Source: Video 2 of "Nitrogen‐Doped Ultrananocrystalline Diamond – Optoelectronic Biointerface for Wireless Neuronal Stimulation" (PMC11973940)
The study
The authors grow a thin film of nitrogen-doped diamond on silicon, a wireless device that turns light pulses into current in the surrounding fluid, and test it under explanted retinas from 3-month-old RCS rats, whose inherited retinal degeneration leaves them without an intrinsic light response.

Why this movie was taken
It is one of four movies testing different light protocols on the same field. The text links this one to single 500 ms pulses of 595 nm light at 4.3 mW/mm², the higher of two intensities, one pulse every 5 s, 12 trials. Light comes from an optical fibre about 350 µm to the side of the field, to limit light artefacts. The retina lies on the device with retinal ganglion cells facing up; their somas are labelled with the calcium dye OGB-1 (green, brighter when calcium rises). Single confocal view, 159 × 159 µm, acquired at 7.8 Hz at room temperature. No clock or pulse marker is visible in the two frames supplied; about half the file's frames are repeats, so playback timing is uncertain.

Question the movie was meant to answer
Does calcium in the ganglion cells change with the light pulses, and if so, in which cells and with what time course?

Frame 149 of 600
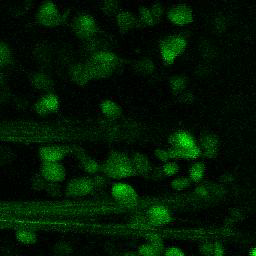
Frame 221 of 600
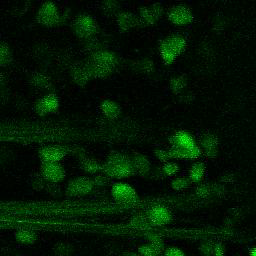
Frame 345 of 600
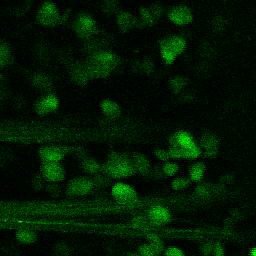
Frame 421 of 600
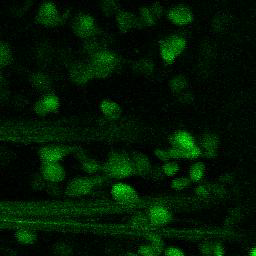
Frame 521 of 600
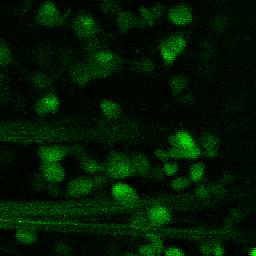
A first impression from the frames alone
One cell switches between onset and offset responses, almost alternating from pulse to pulse. Seen, from the notes: onset rises at frames 159, 236, 275, 353 and 430, but only offset rises at 198, 314, 391 and 469. No two onset failures are consecutive. Four failures placed at random among nine pulses would avoid each other about 12% of the time, so alternation is suggestive and not proven. Inference: a successful onset burst may leave an after-hyperpolarisation, synaptic depression or inhibition that outlasts 5 s and blocks the next onset, while the offset drive has more margin. Onset and offset would then be separate drives converging on one cell.

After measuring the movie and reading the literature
One retinal cell intermittently skips its light-on response
One of 61 measured cells in a blind rat retina on a light-powered diamond stimulator missed its response to the start of the light on 4 of 12 pulses while still responding after light-off, and the misses cannot be shown to alternate.

Untested or failed first: alternation does not pass its test, no spikes were recorded, and no other movie repeats this protocol. The claim covers 1 of 61 measured cells and 12 pulses in one retina.

In this blind retina, ganglion cells lie on a diamond film that passes current one way at light-on and, more weakly, the other way at light-off (Figs 5c, 6a). The first reader saw one small soma respond to light-on on some pulses and only to light-off on others.

The skipped onsets are real. Stray light read row by row gives the pulse times. Calcium rises during the light on 8 of 12 pulses (9.4±2.3 levels, about 10%) and not on pulses 5, 8, 10 and 12 (-1.2±1.4), with nothing between 0.5 and 7.2. The split holds without haze removal and in both halves of the soma. Scan phase, movement, lamp strength and neighbours do not account for it.

'Switching' is not quite right. A rise follows light-off on all 4 failures, and the fitted offset exceeds 2 SE on 11 of 12 pulses. On success trials the added step is +3.1±0.6 with haze correction but about 0.3 without, so it is the weaker part. The offset looks smaller when the onset fired (5.6 against 11.4); this survives an equal-offset simulation but its size depends on the assumed decay. Other cells show pure onset, pure offset or both.

Alternation is not supported. Over 12 pulses, four non-adjacent failures arise by chance 25% of the time, and the last response does not predict the next onset (p>0.5), though 12 pulses have little power. Failures lean late (p=0.08), and some other cells lose their onset responses after early pulses. Trains at the same interval evoke larger responses on 12 of 12 trials. Inference: the onset is near threshold and fails by chance or drift. Against this, the one response at low intensity is larger (16 levels) than the high-intensity onsets, and the weaker current phase gives the more dependable response. Circuit drive and residual light sensitivity stay open; bare silicon was tested only at low intensity.

The paper plots this cell in Fig 7b(ii) and circles all 12 pulses; its 1.5 s rule counts light-off rises as successes. The passages read do not mention offsets or failures. Start and end responses are known in prosthetic RCS retina (PMC5816604), so this is a new case of a known kind; what is left is the all-or-none onset loss in one cell.

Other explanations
1. Alternation from memory over 5 s (after-hyperpolarisation, depression, inhibition). FOR: 0 of 4 failures adjacent; last pulses run S F S F S F from 7. AGAINST: chance 0.25 over 12 pulses (0.12 came from nine); switches p=0.21; with a failure trend p=0.10; lag-1 rho -0.21, p=0.54; previous late response rho -0.23, p=0.50; first four all succeed; Video 4 responds 12 of 12 at this interval. But 12 pulses have little power. 0.15-0.2.
2. Slow fall in excitability. FOR: failures lean late (p=0.077); baseline against onset rho -0.64, p=0.03; other ROIs lose onset after early pulses, e.g. (62,248), (146,251), (148,66). AGAINST: detrended baseline p=0.12; baseline enters the onset measure. May combine with threshold failure; 0.35.
3. Haze or scan-phase artefact. AGAINST: present without subtraction; failure phases .70 .07 .65 .23 interleave with successes. Under 0.02.
4. Lamp or shared network state. AGAINST: haze 3.5-4.0 on every pulse; (120,189) responds 12 of 12; 23 other responders, median rho -0.04; 1 of them above 0.59. 0.03.
5. Movement. AGAINST: at most 0.04 px. Under 0.02.
6. One event with variable latency. AGAINST: corrected second step on success; no rises begin mid-light. Weakened if haze is over-subtracted. 0.1.
7. Residual light sensitivity. Bare-silicon control Fig S6 ran only at 1.1 mW/mm2. Not excluded; 0.1.

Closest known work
Nearest: PMC5816604 (passages read). RCS rat ganglion cells on photovoltaic arrays respond to the start of stimulation and longer to the last pulse of a train, called an excitatory OFF response. Same: start and end both excite in degenerate retina. Differs: spikes, 20 Hz trains; no per-trial onset loss in those passages. Left as new: one cell in which the onset drops out all-or-none while the light-off response persists.
PMC9134491 (passages read): capacitive quantum-dot device, spike success rate depends on intensity and frequency. Differs: cultured neurons, 20 ms pulses.
PMC9407683 (passages read): desensitisation at 20 Hz, not obvious at 2 Hz; speaks against memory at 0.2 Hz.
PMC5653866 (passages read): short- and long-latency spikes and damped oscillation; 0.1-0.5 ms pulses.
PMC11070775, PMC11582505 (searched inside): no matching passage.
PMC11973940 (source): same cell, no onset/offset split.
Period-doubling search: nothing relevant.

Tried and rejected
Rejected as causes: duplicate frames, haze over-subtraction, scan phase, bleed from neighbours ((169,169), (178,183), (201,191) lack the pattern), movement, pulse energy, shared population state. Not supported: above-chance alternation; dependence on the preceding response. Narrowed: 'offset on all 12 pulses' is 11 of 12 above 2 SE. The offset-size difference survived a null simulation in which offsets are equal and onsets vary, but the offset on success trials runs from 9.7 to 1.9 as the assumed decay goes from 6 to 20 frames, so its size is not fixed. The dip during light on failures (-1.2) is of sham size and was not pursued. Video 3 was checked only at three assumed pulse phases and by a 4 SD threshold.

